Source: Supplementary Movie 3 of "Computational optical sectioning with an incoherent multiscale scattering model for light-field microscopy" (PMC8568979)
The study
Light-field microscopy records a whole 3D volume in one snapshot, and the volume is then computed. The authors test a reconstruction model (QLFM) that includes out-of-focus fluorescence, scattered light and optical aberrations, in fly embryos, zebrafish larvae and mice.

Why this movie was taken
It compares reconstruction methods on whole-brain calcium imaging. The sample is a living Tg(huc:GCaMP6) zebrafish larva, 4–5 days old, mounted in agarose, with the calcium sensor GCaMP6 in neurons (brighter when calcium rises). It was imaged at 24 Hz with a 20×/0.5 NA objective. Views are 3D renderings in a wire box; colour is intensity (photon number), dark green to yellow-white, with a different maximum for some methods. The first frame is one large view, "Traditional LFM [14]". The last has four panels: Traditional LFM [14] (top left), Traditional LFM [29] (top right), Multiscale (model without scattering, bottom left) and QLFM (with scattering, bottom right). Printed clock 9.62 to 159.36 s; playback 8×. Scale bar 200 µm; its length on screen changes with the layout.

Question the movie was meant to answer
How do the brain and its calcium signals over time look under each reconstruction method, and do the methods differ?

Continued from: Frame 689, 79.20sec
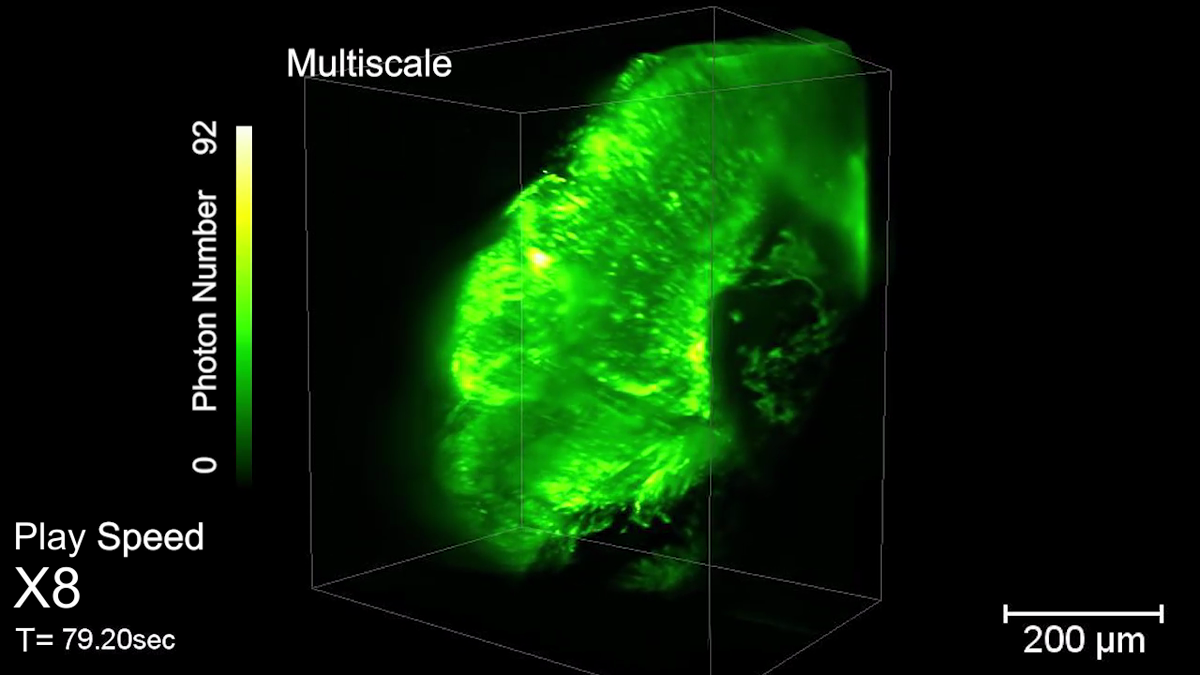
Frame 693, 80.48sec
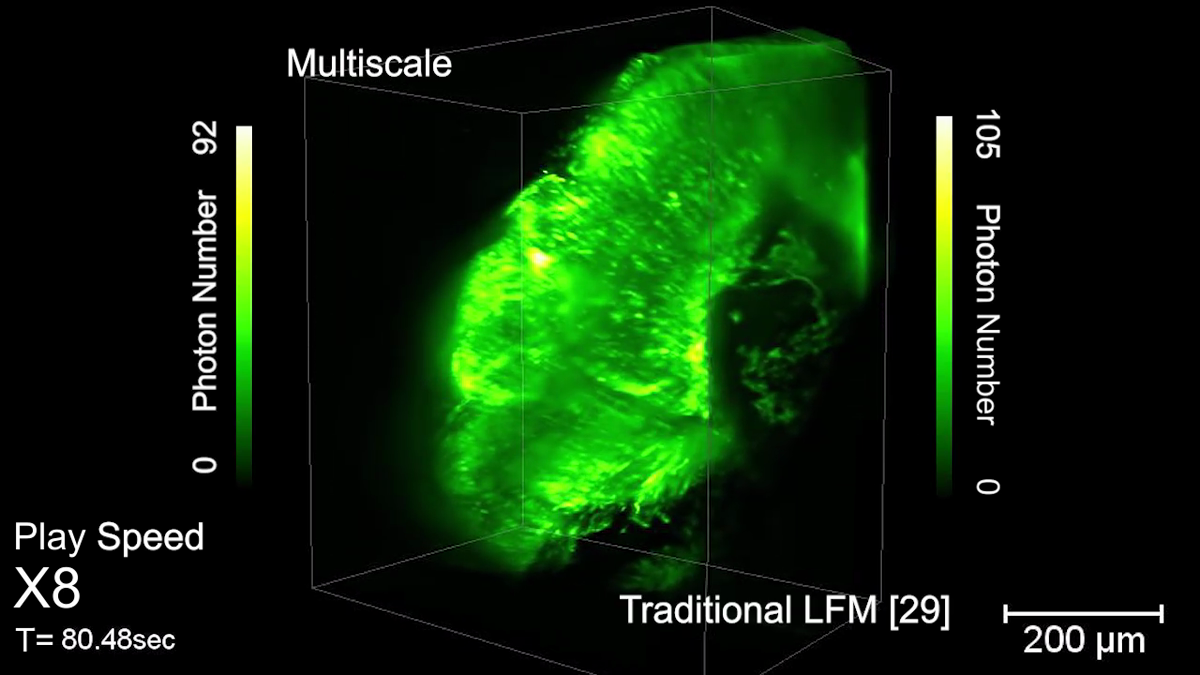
The brain holds its level of activity over these 1.3 seconds, with no population burst like the pair near 36 s. The small bright points across the tecta and hindbrain, the compact spot at the tectum–hindbrain border and the bright tectal margin beside the dark cavity keep their places and nearly their brightness. Because one reconstruction still covers the brain, a large, widespread calcium rise at either moment should have shown. A response that came and went between the samples, or weak firing in single cells, could be missed.

The curved strands and speckles in the cavity also keep their form and dim glow. That fits a fixed structure such as sensory neurites at resting calcium, but skin autofluorescence would be just as steady, so their identity stays open.

At the hindbrain end, a distinct bright strip remains along the cut edge, so my "faint edge haze" understated it; its smooth, abrupt edge still fits misassigned light.

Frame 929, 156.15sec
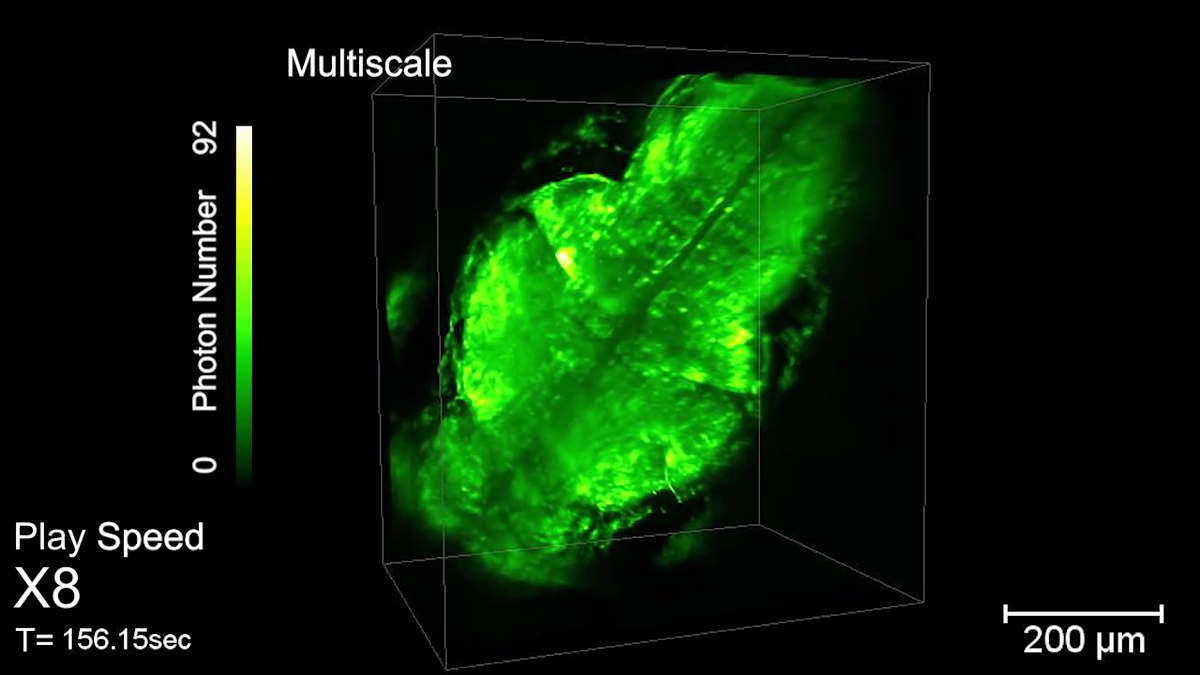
The brain has a weak shared rise at 107.41 s, under the second reconstruction: the inner tecta and a hindbrain patch brighten together and are back by the next sample 1.3 s later. A still fainter rise in the same kind of places appears at 153.6 s under Multiscale. Both fit small spontaneous calcium signals, far below the pair near 36 s. The second reconstruction covers the brain at 93 and 106 s, and the Multiscale model is back by 130 s, so the return of the broad midline patches and hindbrain-end mass, and their later loss, are not calcium changes.

From 130 to 156 s, under one model, the bright points keep their places. The hindbrain now shows a narrow dark groove lined by such points, probably cell bodies or small clusters beside the midline. This supports a real midline, where a ventricle or cell-poor tissue holds little GCaMP6.

Sharp dark borders, roughly mirrored, separate each tectum from the tissue behind, probably cerebellum. The bright margin beside the cavity lies behind this border, so I was wrong to call it tectal. A similar strand-lined cavity across the midline makes paired inner ears more plausible, without proving the strands are neurites.

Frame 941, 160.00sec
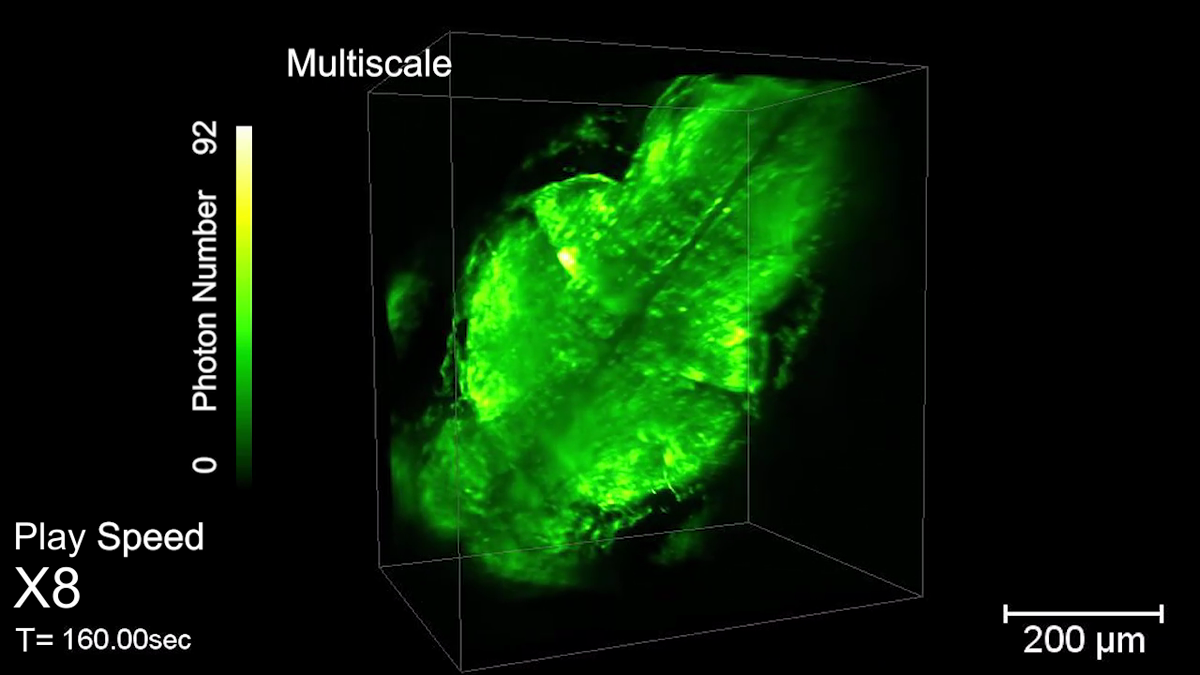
The brain shows no population burst over these 3.9 seconds. The bright points in both tecta, along the hindbrain midline and in the tissue behind the tecta keep their places and nearly their brightness, and small differences follow the turning view. With one reconstruction throughout and samples about 1.3 s apart, repeated or sustained bursting on the scale seen near 36 s is unlikely, though a single brief response or sparse firing could still be missed.

The compact bright spot also stays lit throughout, longer than the roughly one-second decay of the earlier bursts. That fits cells or neuropil rich in sensor, although tonic firing could hold calcium high. It lies just behind the dark border of one tectum, so calling it an "intense tectal structure" was probably wrong: it more likely belongs to the cerebellar side. The other side's brightest patch sits nearer the outer margin, so the two may not be matching structures.

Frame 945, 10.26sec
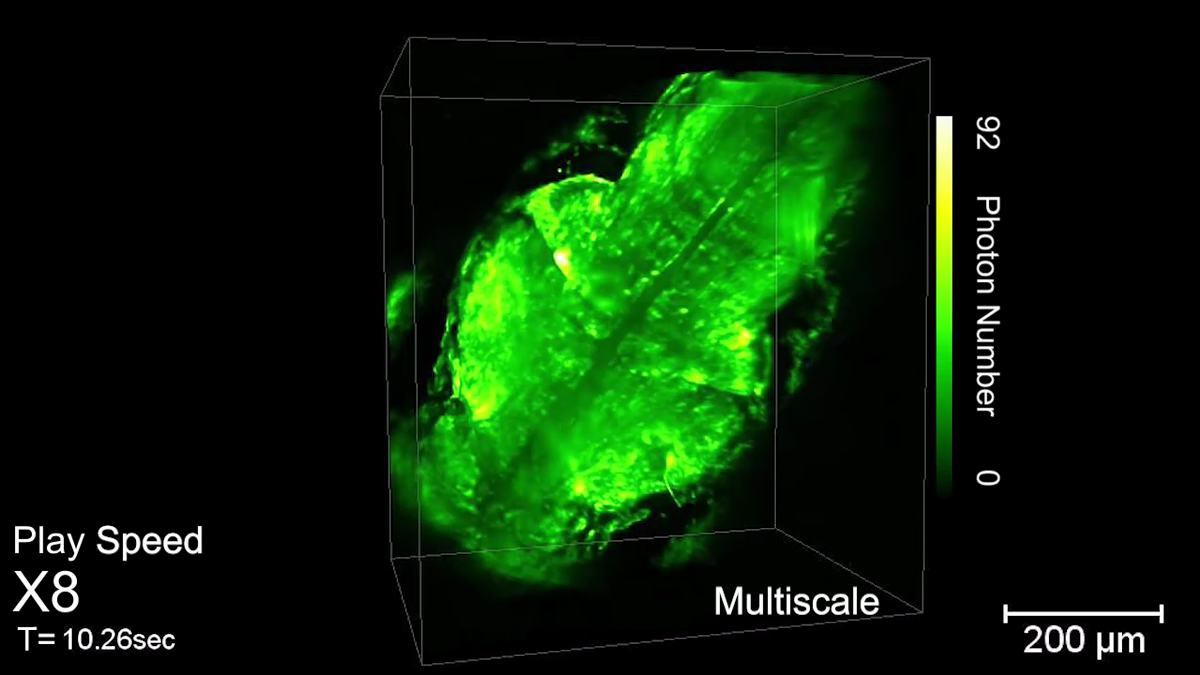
The recording has not moved on: the clock returns from 160.00 to 10.26 s, showing the same brain near its start, with no burst pattern like the pair near 36 s. One model and intensity scale apply to both moments, so early and late states can be compared, allowing for a turned view.

Most bright points in the tecta, the probable cerebellum and along the hindbrain midline keep their layout 150 s apart, fitting anatomy filled with resting GCaMP6. The exception is a pair of points beside the midline just behind the tecta, which is brighter early. The same place had the local burst in the first replay, so these are probably active neurons, now resolved as separate points. The compact spot behind one tectum has nearly the same brightness at both moments, which fits a sensor-rich structure and gives no evidence of bleaching or a fall in its calcium. One hindbrain flank also has a brighter, striped patch early; calcium there could differ, but the stripes suggest a reconstruction contribution.

The dark midline groove is wider and clearer between the tecta early, and a thin curved strand beside one tectum's outer margin looks more continuous. The turned view or slight tissue movement could explain both, without neural activity.

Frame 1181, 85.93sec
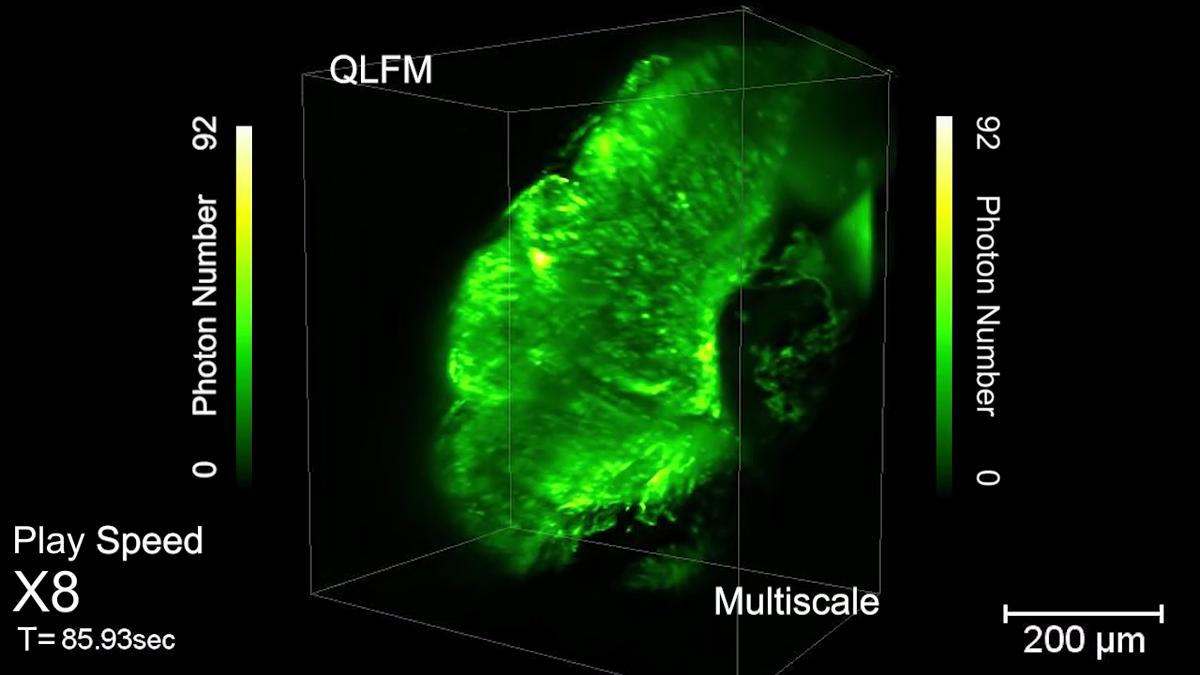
The brain shows the paired bursts again, now resolved by the Multiscale model. At 34.63 s the cerebellar patches and both hindbrain flanks are about 15 to 25% brighter than a sample earlier, against about 11% in the tecta and almost nothing in the forebrain. The signal drops by 35.91 s, climbs again at 37.19 s and peaks once more at 38.48 s, when the forebrain lobes also rise by about 12%. Individual points and short streaks light up together on both sides of the midline, as expected if calcium enters many neurons driven by a common command. The abrupt rise and quick fall rule out the slow turn of the view. No burst of that size is seen afterwards.

QLFM covers nearly the whole brain by 48.74 s, so much of the lower background afterwards is not falling calcium. The compact spot behind one tectum, the bright cerebellar margin and the cavity's strands survive scattering correction and hold their pattern through 85.93 s, favouring real, sensor-filled or autofluorescent structures.

The hindbrain-end strip nearly vanishes under QLFM, then reappears at 85.93 s as Multiscale sweeps back over that edge. This strongly supports misassigned light rather than neurons whose calcium rose.

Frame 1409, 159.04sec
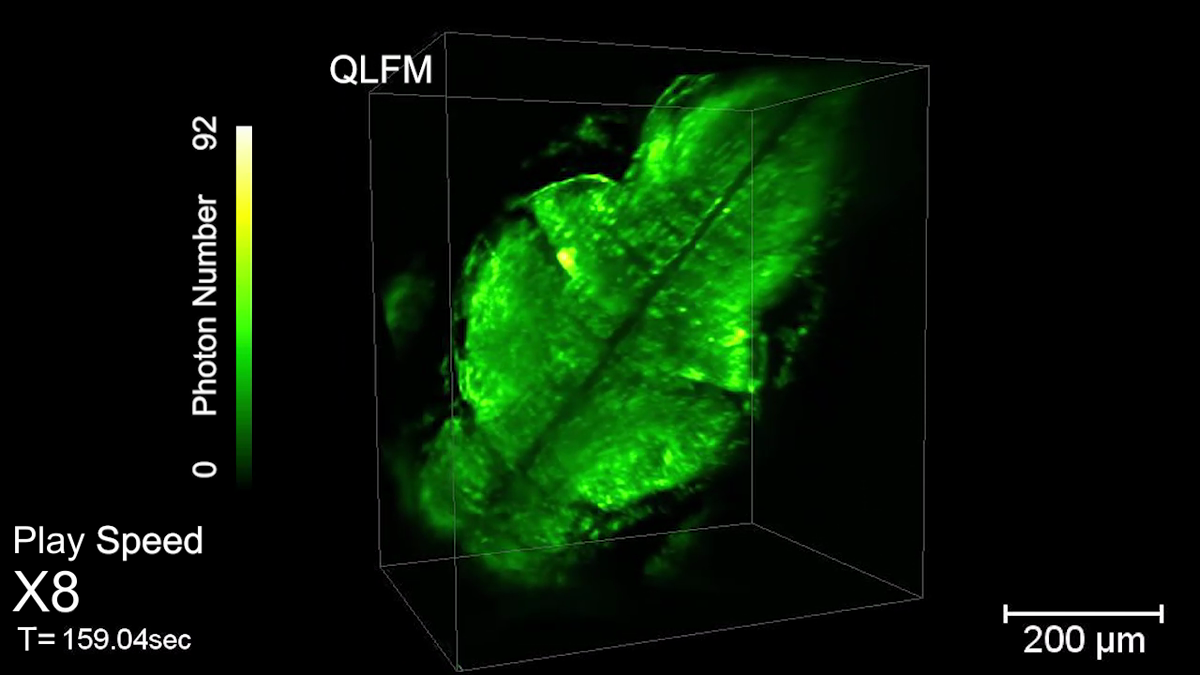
The brain shows no burst on the scale of the pair near 36 s. A weak rise at about 106.5 s lifts both hindbrain flanks and parts of the tecta together for about one sample under Multiscale, and a fainter one appears at about 152.6 s under QLFM. Their bilateral, regional pattern fits small spontaneous calcium signals, although each is close to the noise here. Multiscale spreads across much of the brain until about 110 s, then QLFM replaces it by 134.67 s, so the slow rise and fall in overall glow is not a calcium change.

From 134.67 to 159.04 s, under QLFM alone, the compact spot behind one tectum and the bright cerebellar margin stay lit, fitting sensor-rich tissue or tonic activity. A few midline hindbrain points and one bright flank patch look weaker at 159.04 s; their calcium could have fallen, but the turning view could also explain it.

The narrow midline groove and the tectum–cerebellum borders stay sharp with scattering modelled, which makes real sensor-poor gaps, such as ventricle or tissue boundaries, more likely. The hindbrain-end strip is lost again, as misassigned light predicts. A dim patch separated from one tectum's outer side could be retinal neurons, though its identity is uncertain.

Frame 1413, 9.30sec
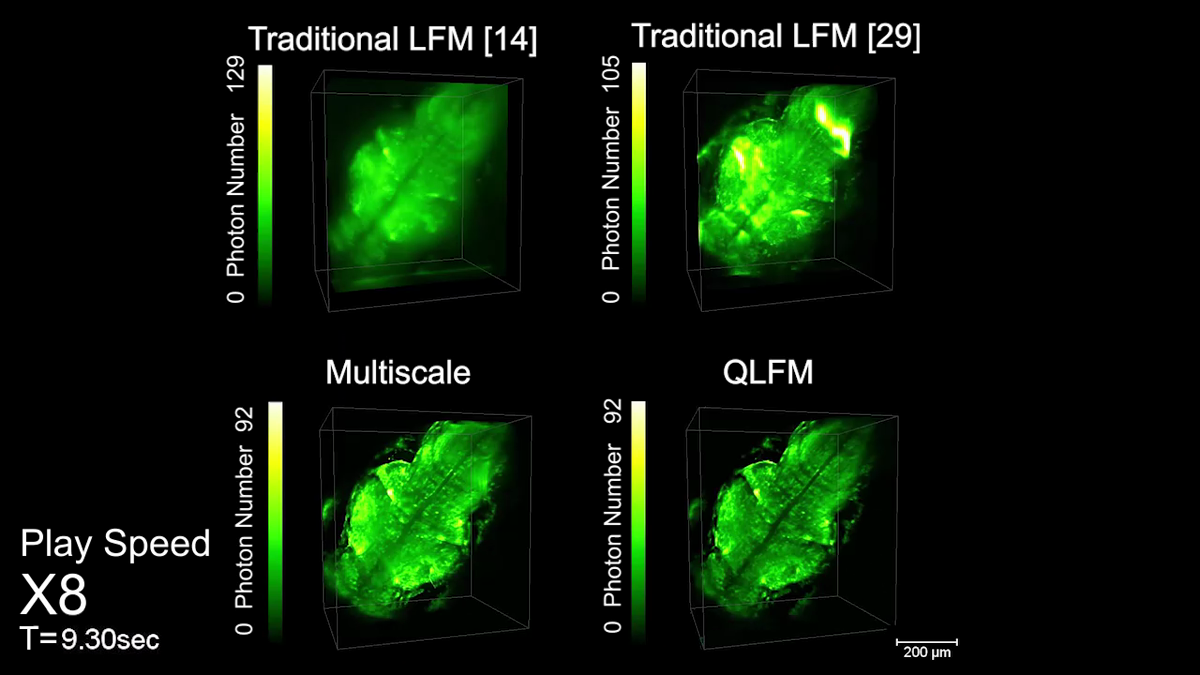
The brain has not moved on: the clock returns from 159.04 to 9.30 s, and four reconstructions now show the same neurons under one printed time. If the panels are exactly in step they share one calcium state, so most differences between them must come from the methods and their different intensity scales rather than from firing. No panel shows a pattern like the bursts near 36 s.

The brilliant hindbrain-end mass appears only under Traditional LFM [29], the most direct evidence yet that it is misplaced light. My suggestion that regional calcium might explain its greater early brightness is therefore weak.

The dark midline groove and the tectum–cerebellum borders are sharp in both Multiscale and QLFM, while the midline is faintly traceable in Traditional LFM [14]; this agreement favours real sensor-poor gaps. The compact spot behind one tectum also survives in both newer models. The hindbrain flank glows more under Multiscale than QLFM, so its early striped patch was probably partly scattered light, rather than high calcium alone.

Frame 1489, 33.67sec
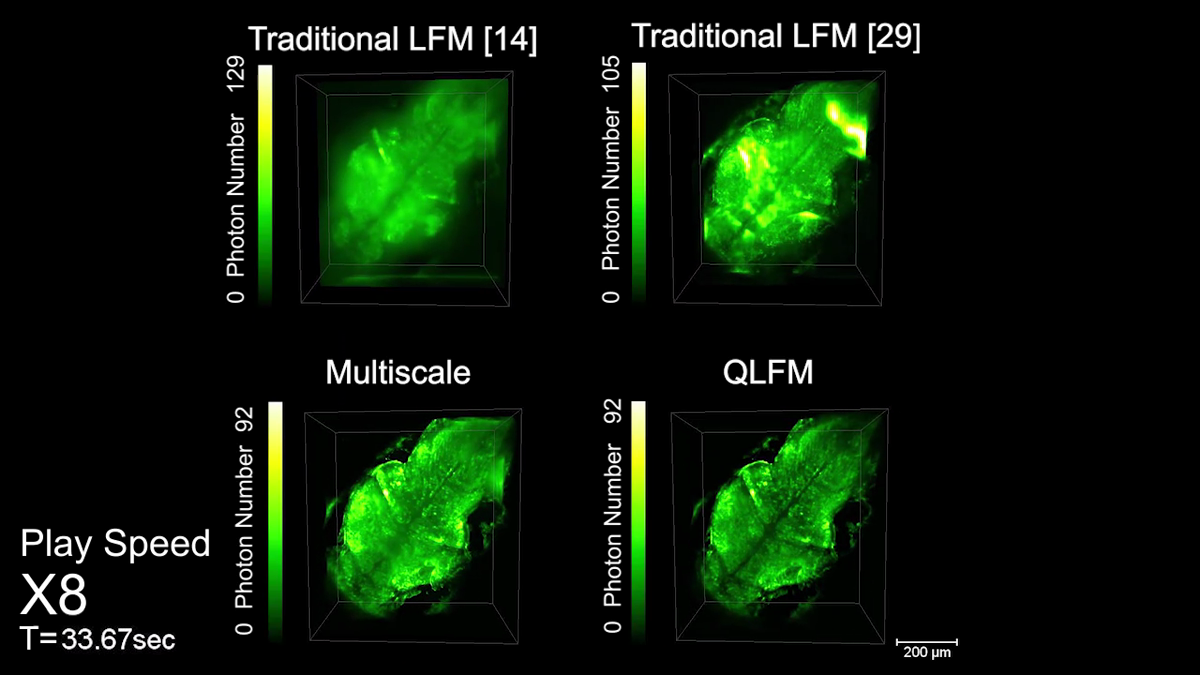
A small group of cells beside the midline, behind the tecta, fires near the start of this replay, as in the first one. Its two or three points brighten between 9.30 and 10.58 s in both Multiscale and QLFM, and by 11.87 s in Traditional LFM [14], then fade over several seconds. Seeing the same points in three reconstructions makes real neurons very likely. The later appearance in [14] means its panel probably runs a fraction of a second to a second behind the others, so the panels are not exactly simultaneous.

A weak rise at 20.84 s lifts both hindbrain flanks and parts of the tecta in Multiscale and QLFM, and drops by the next sample. It is only about an eighth of a large burst, but the bilateral pattern fits a small shared calcium signal. No large population burst occurs before 33.67 s, and the remaining bright points keep their pattern, fitting resting GCaMP6.

Traditional LFM [14] now shows thin streaks at the rear of both tecta, near borders that Multiscale and QLFM resolve. They sharpen as the view turns, so they probably mark layered tissue or fibres seen edge-on, not rising calcium. That makes a matched pair more plausible than I last suggested.

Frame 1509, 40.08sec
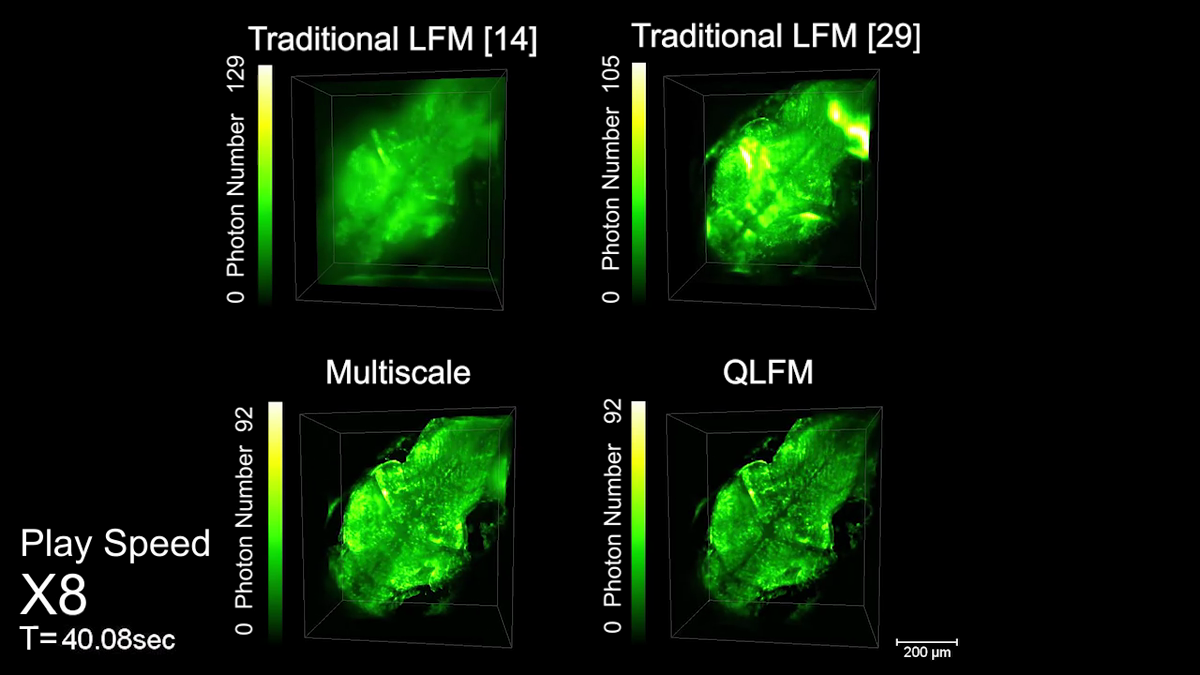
The brain's pair of bursts is replayed under all four reconstructions, and the newer models place them in both hindbrain flanks, the probable cerebellum and, more weakly, the tecta. In Multiscale and QLFM the cerebellum and hindbrain rise by roughly 20 to 25% at 34.95 s against about 10% in the tecta, fall back by 36.23 s, rise again to about 17 to 35% at 37.51 s, and have roughly halved by 38.80 s. QLFM looks dimmer, but its fractional rise is about the same as Multiscale's. The forebrain lobes rise least, and later, reaching about 10% at 38.80 s, so they may be recruited after the hindbrain.

At 37.51 s the hindbrain and the strands in the cavity beside it jump by roughly 3 µm and blur in both newer models, then return by 38.80 s, while the wire box turns smoothly. No other moment in this replay does this. The larva probably tried to move during the second burst, which supports a motor command, though the tail is not seen. In other larvae, hindbrain and cerebellar activity accompanies spontaneous fictive swims (PMC4841782).

The two traditional panels do not jump at 37.51 s, and [14] shows no first burst at 34.95 s, rising only from 36.23 to 38.80 s. Its panel therefore lags by about half a second or more, so its later fading does not mean the tecta stay active longer. At 40.08 s more than a third of the second burst's extra signal still remains in the newer models.

